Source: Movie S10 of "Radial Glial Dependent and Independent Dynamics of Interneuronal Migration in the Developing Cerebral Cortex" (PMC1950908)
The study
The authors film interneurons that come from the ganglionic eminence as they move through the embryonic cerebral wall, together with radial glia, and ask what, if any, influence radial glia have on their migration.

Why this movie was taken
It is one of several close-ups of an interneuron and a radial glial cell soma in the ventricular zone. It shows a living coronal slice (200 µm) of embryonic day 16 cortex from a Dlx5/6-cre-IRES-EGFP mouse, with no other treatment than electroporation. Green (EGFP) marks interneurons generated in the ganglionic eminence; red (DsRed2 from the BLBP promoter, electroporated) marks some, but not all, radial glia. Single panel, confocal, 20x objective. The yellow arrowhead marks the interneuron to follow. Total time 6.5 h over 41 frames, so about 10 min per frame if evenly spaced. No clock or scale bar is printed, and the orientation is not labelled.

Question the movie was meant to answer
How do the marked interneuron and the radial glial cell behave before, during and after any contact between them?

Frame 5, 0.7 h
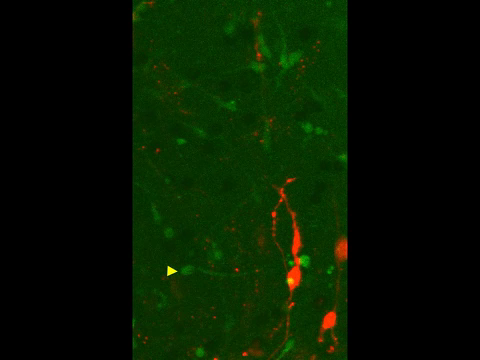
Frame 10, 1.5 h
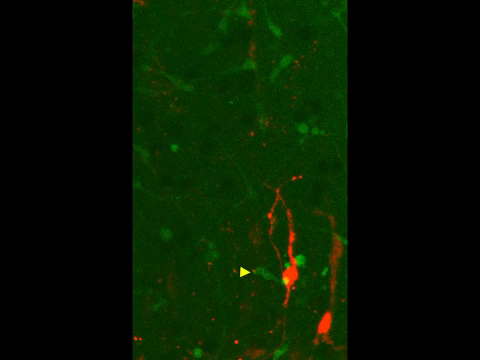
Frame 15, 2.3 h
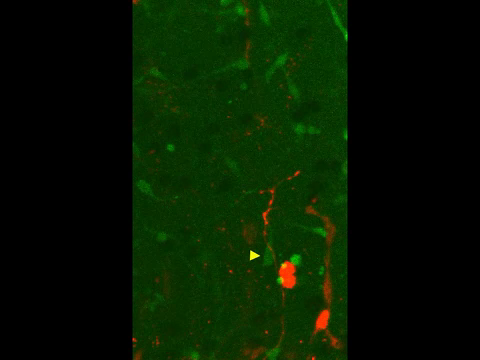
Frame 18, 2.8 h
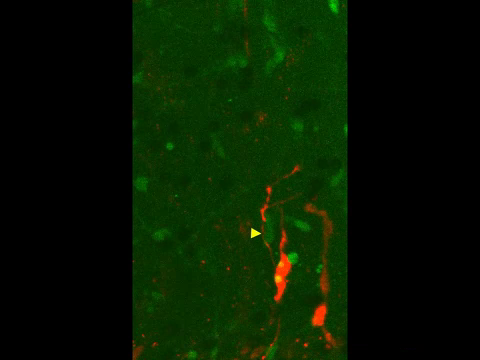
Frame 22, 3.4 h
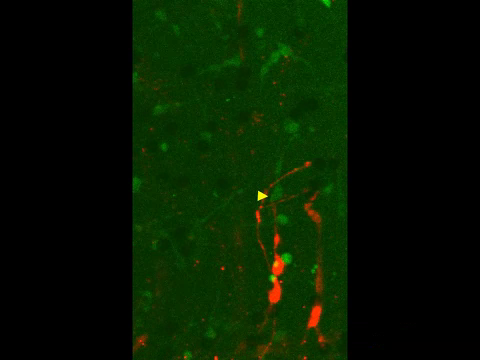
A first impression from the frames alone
Mitotic rounding of the DsRed2 cell may trigger the interneuron's turn by removing its foothold. Seen: the interneuron's ventricle-directed branch reaches the lower flank of the DsRed2 cell by 1.3-1.5 h and its soma stalls. The cell withdraws its thick processes and rounds between 1.8 and 2.1 h. The branch is lost by 1.9 h, and the soma turns about 90 degrees along the one nearby DsRed2 structure that did not withdraw, the thin fibre. Established: rounding cells generally reduce adhesion to their surroundings, and branch stability steers interneurons. Inference: influence could run from the glial cell cycle to the interneuron, with division acting as a local direction switch, instead of contact prompting division. With one encounter, coincidence or overlap in depth remains possible.

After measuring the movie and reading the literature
A migrating neuron turns as its neighbour divides
In one filmed encounter, a migrating neuron lost the branch touching a brain stem cell in the same ten-minute step as that cell rounded up to divide, and then climbed a thin fibre; because the neuron was already forked and another neuron turned beside a cell that did not round up, the film cannot show that division caused the turn.

The tests that would decide this question could not be run: many encounters split by cell-cycle state, depth sections to prove contact, and delayed mitosis. There is one encounter with a dividing cell, so cause is untested.

In embryonic cortex, interneurons crossing the ventricular zone meet radial glia, which are dividing stem cells. The first reader proposed that mitotic rounding removes the interneuron's foothold and makes it turn.

The sequence is real. The interneuron arrives with a forked leading process (frames 8-9). Its lower branch joins, in projection, the flank of the red cell at about frames 9-12 and the soma stalls. At frame 13 the joining signal falls from z 9.6 to 3.2 and is gone by frame 15. In the same step the red cell loses its bright thick processes and rounds (aspect ratio 1.8 to 1.22, then 1.09). The interneuron then turns upward by about 90 degrees along a thin red fibre.

Some measurements favour the reader. The thick process begins to thin at frame 9, before branch loss. Near the contact, at y=276, the cell edge lies about 2.5 pixels inward of drift at frame 13, and the bead there becomes exposed; higher up, at y=272, there is no inward shift. Clear ascent along the fibre comes only after rounding.

Others do not. The upper arm of the fork is visible 40-50 minutes before rounding, although it shortens to a stub at frames 10-12 and may have regrown. The red cell keeps a thin fibre through mitosis, and at the end it runs to the lower daughter, as known for radial glia. So not every foothold is lost; that the neuron climbs the dividing cell's own fibre is inference.

In the other movies, 0 of 4 show a followed interneuron beside a rounding cell. In S9 an interneuron turns upward on a cell that does not become spherical over frames 9-23, although that cell's red area splits and shrinks after frame 25, which I did not resolve. The source paper states that turning occurs with undividing or dividing cells and gives 18.3% of soma contacts, but does not split the figure by division. Rounding is therefore not required, while an added effect of mitosis remains open.

I favour ordinary branch selection with coincident mitosis (about 65%); interneurons normally extend and retract branches to steer. Release by rounding stays at about 20%. The source paper already reports the contact, turn and division. What is left as new is the timing within one encounter. Figures 1, 4-8 and S1 were not opened.

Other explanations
1. Mitotic rounding releases the lower branch and biases the turn: about 20%. For: same-interval timing, prior thinning, possible inward edge shift, ascent afterwards. Against: earlier fork, S9. Order within one frame cannot be resolved.
2. Overlap in depth without contact: about 8%. No z-stack for this movie; untested.
3. Contact prompts division: about 3%. Thinning begins at frames 9-10, together with first clear contact; too quick by inference.
4. Shared mechanical or light effect: about 4%. No brightness step; not otherwise tested.

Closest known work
Nearest opened: PMC1950908, the source: same contact, turn and division, and turning without division. Left as new: only the frame-by-frame timing of branch loss against rounding in one encounter, and the untested reversed cause.
PMC5290330 (passages opened): radial glia retain a thinned basal fibre through mitosis, kept by one daughter; the other grows its own along it. Matches the red cell; human tissue, no interneurons.
PMC7642122 (passages opened): interneurons repeatedly extend and retract leading-process branches to set direction; no dividing glia.
PMC7822038 (passages opened): basal process inherited by one daughter.
PMC13154952, PMC6553843 (abstracts only): adhesion change in division; divisions coordinated with endoderm migration.

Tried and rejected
My earlier statement that the cell surface did not pull away is withdrawn: it holds at y=272 but not at y=276, nearer the contact. My earlier statement that the upper branch never disappears is narrowed to a stub that may have regrown. Green along the fibre at frames 6-13 (z 1.5-3.4) may be red bleed-through, so no process is claimed there before frame 14. The bead as branch tip is rejected: it is present from frame 1. The first green display range failed and was redone. S21 was too crowded. Searches gave no precedent for glial mitosis steering interneurons.

